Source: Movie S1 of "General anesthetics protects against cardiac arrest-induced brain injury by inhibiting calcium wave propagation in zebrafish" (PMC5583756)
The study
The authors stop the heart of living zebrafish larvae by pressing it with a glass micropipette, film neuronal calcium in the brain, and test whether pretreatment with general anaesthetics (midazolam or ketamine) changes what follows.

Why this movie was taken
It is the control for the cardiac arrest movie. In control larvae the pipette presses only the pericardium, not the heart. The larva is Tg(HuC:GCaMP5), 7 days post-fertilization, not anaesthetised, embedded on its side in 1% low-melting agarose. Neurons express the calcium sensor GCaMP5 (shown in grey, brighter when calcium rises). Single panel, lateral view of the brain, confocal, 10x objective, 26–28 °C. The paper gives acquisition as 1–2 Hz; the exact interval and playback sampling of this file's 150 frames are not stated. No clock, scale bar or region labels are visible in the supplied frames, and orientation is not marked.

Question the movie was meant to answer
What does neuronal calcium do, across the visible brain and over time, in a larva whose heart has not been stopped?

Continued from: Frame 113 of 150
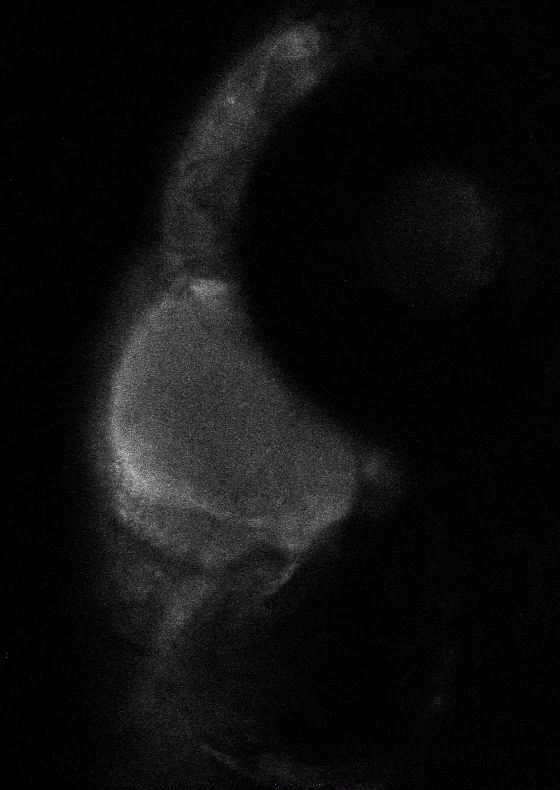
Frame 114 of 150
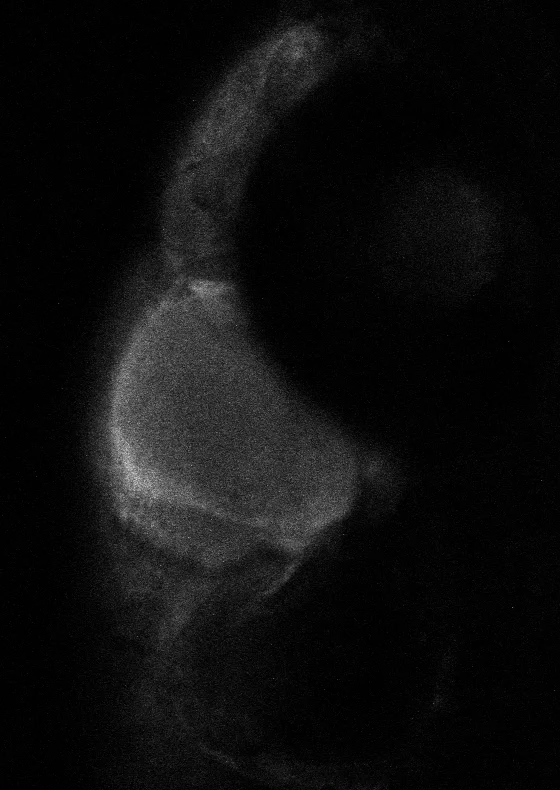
The shared burst is over, and the neurons are back near their calcium baseline. Within one frame the tiny spot in the probable telencephalon disappears, the bright neuropil at the rear of the tectal band fades, and the hindbrain streak loses most of its rise. The tectal outline moves only slightly, far less than would be needed to carry such patches away.

The same one-frame rise and fall at frames 21 and 96 suggests a network that is recruited briefly and resets, with pumps and exchangers clearing calcium after repolarisation. GCaMP5 can lose much of its signal at this frame spacing. The slight lens brightening fades too, so a small reversed depth change could contribute, and fading alone cannot separate it from calcium clearance.

The tectal neuropil keeps its moderate level, and no calcium rise persists or spreads, consistent with neurons that remain polarised.

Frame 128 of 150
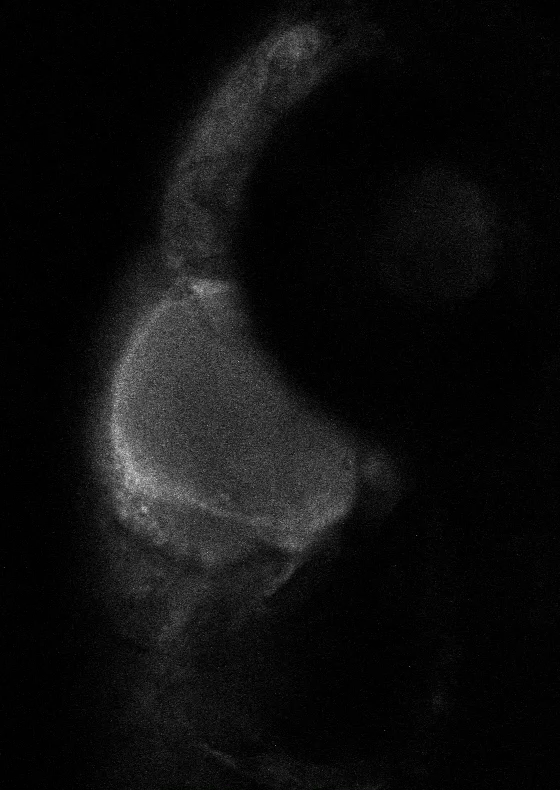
One or two neurons just behind the tectum's rear boundary, in the caudal tectum or cerebellum, probably fire in bursts. A cell-sized spot there doubles in brightness at frame 123 and then fades stepwise through frames 124 to 126. It brightens again, almost as strongly, at frame 128. A sudden rise with a decaying tail is what GCaMP5 shows after a spike burst, and tissue passing through focus would rarely decay so smoothly. The spot lies about a cell's width from the point active at frames 96 and 103, which brightens more weakly here, so a neighbouring neuron is probably involved.

Earlier, the forebrain tip rises by 30 to 40% at frames 115 and 116, perhaps in olfactory terminals. At frame 120 a patch at the front of the tectal neuropil brightens by about a quarter, close to the site active at frame 55, and is gone by the next frame.

The rest of the tectum changes by only a few per cent. Such confined rises fit spontaneous firing in a polarised network rather than energy failure.

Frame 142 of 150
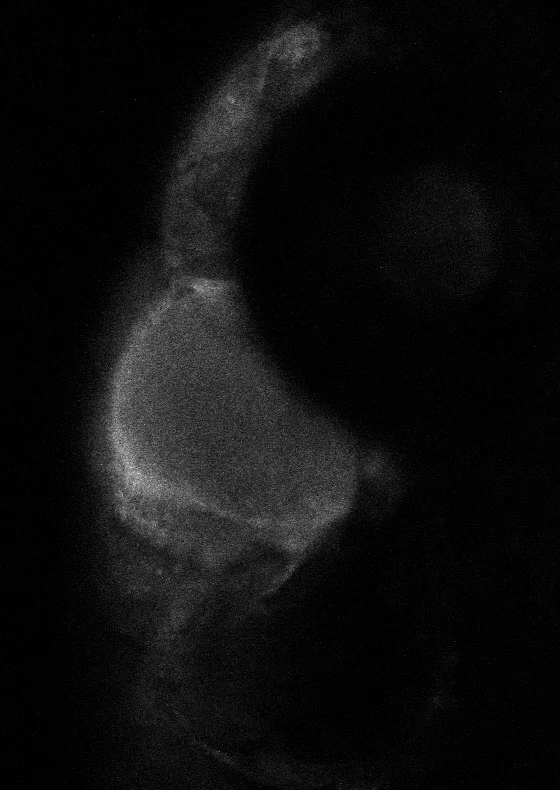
Small groups in the forebrain and hindbrain fire at different times. The spot behind the tectum fades over frames 129 to 132 after its second burst, as expected while calcium is cleared. At frame 138 the hindbrain streak rises by about a third, with the cell-sized point beside it, repeating the pair seen at frames 5 and 37 without the tectal band. A weaker rise of the streak at frame 134 comes with mild tectal brightening.

A telencephalic spot brightens at frame 132 and again at frame 142, each time within about a cell's width of the cluster at frame 84 and the spot at frame 113. That recurrence at one site favours a small group of spontaneously active neurons. The streak shows no matching rise at frame 142, so this forebrain activity does not depend on the hindbrain event.

The tectal margin and neuropil stay within a few per cent of their level. No calcium rise has accumulated or spread this late in the recording, consistent with neurons that still extrude calcium and remain polarised.

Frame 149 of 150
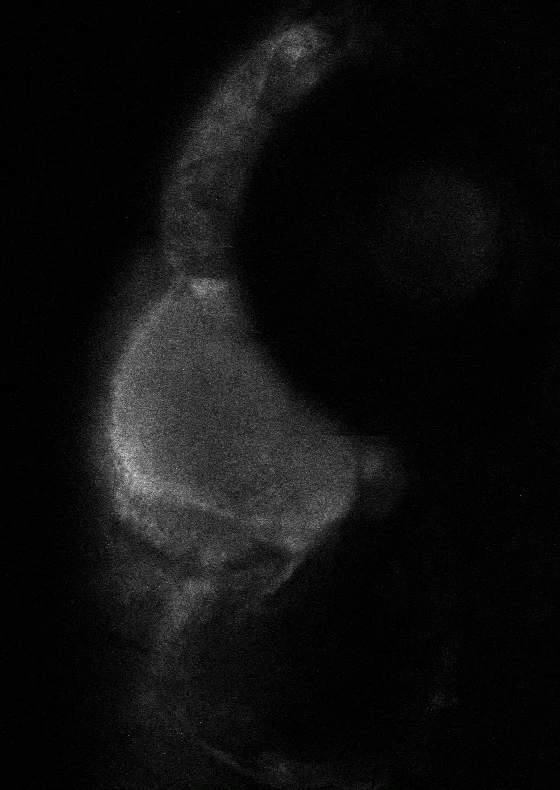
Neurons in the tectum and hindbrain probably fire together around a sudden movement at frame 149. The telencephalic spot of frame 142 is gone by frame 143. A faint cell-sized spot in the probable cerebellum glows from frame 145 to 148, perhaps one neuron firing, while most of the brain stays near baseline. At frame 149 the neuropil band beside the tectal margin brightens by about 22% and the hindbrain streak behind the tectum by about 60%, its largest rise in the movie so far.

A straight cut at the edge of the knob below the tectum, between eye and ear, suggests the larva jerked while that frame was being scanned. If scanning ran from the forebrain end, the tectal brightening was recorded before the jerk, which would fit firing leading into a swim attempt. The hindbrain rise would have been recorded after it, so displacement could enlarge that part. Both patches nevertheless match those of frames 21, 96 and 113 closely, which favours the same network being recruited again.

The rise stays regional, with no spreading front; whether it clears is not yet shown.

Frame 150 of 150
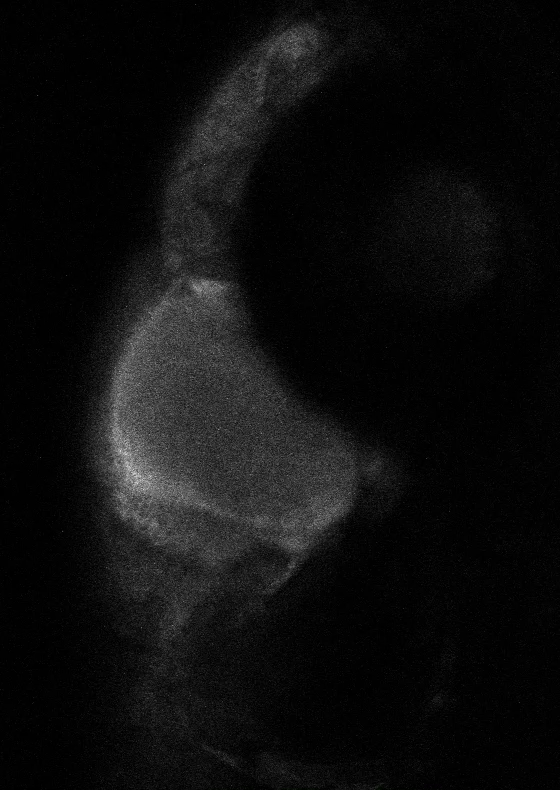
The tectum and hindbrain return to their calcium baseline within one frame, as the larva's brain settles after the jerk. The neuropil beside the tectal margin loses its whole rise, leaving the margin's usual glow. The hindbrain streak falls back to its earlier level, and the straight cut beside the knob gives way to a smooth outline.

This fits neurons repolarising and pumps and exchangers clearing calcium, as after frames 21, 96 and 113. The reversal of the jerk probably adds to the dimming in the hindbrain, where the rise was recorded alongside movement, but the streak keeps its place and resumes its usual faint form.

Across the movie, activity appears brief, local or regional, and returns repeatedly to the same few sites. No sustained flood or travelling front develops, consistent with neurons that keep their ion gradients while the heart is spared, although neither ATP nor blood flow was measured here.

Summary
Neurons keep resting calcium low by using ATP-driven pumps to hold ion gradients and extrude calcium. Firing opens calcium channels briefly, and GCaMP5 reports the rise and its clearance. In this larva, small groups of neurons brighten by roughly 15 to 60% and mostly recover within one to three frames. The clearest pattern is in the hindbrain: the same streak behind the tectum flares at frames 5, 21, 37, 96, 113, 138 and 149. At frames 21, 96, 113 and 149 the tectal neuropil band beside the margin flares with it. Other events are smaller: telencephalic patches (for example frames 45, 84, 94, 132 and 142), the front of the tectum (55 and 120), the caudal hindbrain (56, 68 and 69), and single cells behind the tectum (96, 103 and 123). Movement is definite at frame 149 and the lens changes at frame 96, but the brain shows no measurable sideways shift in the other shared events. Small changes of depth cannot be fully excluded. Blood flow is assumed from the design, not seen.

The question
In a larva whose heart is not stopped, neuronal calcium stays near a steady baseline with brief, local or regional activity. Whole-tectum brightness varies by only about 5%, mostly in slow steps. A rise near frames 32 to 50 accompanies a changing fine texture, and the dip near 51 to 60 is shared by the lens; drift of plane or illumination probably explains both. In the authors' cardiac arrest movie, by contrast, the same regions rise about three- to seven-fold. That rise begins in the hindbrain and cerebellum, reaches the forebrain a few frames later, and stays high to the end. Nothing like it happens here. The answer is clear for large, lasting waves and partial for ordinary activity, because depth changes can mimic firing and sparse spikes escape this sampling. It is one larva in one plane, without a stated time scale, and cannot show what anaesthetics do.

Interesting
1. A hindbrain group is recruited at least seven times, and on four of these the tectal band joins it. This may be a motor-related network active around swim attempts: hindbrain neurons follow swim bouts (PMC6134141), and some spontaneous tectal assemblies accompany tail movements (PMC6021757). Confidence is fairly high that it is activity, low for the swimming link. Fast volumetric imaging with a calcium-insensitive red reference and tail motor-nerve recording in a paralysed larva would test it.

2. Cell-sized spots behind the tectum's rear boundary fire at frames 96, 103 and 109, and a close neighbour at 123 and 128. The second fades over about three frames, as a calcium transient should. They may be bursting neurons in the caudal tectum or cerebellum; confidence is moderate to high for firing, low for identity. Nuclear-localised GCaMP with regional markers would identify them.

3. Small spots at the forebrain tip flash at different points within one fixed pattern, for example at frames 20, 36, 41 and 116. They may be olfactory glomeruli or sensory neurons, with low confidence in identity and moderate confidence in activity. An olfactory sensory neuron marker, motion-corrected stacks and odour delivery could test this.

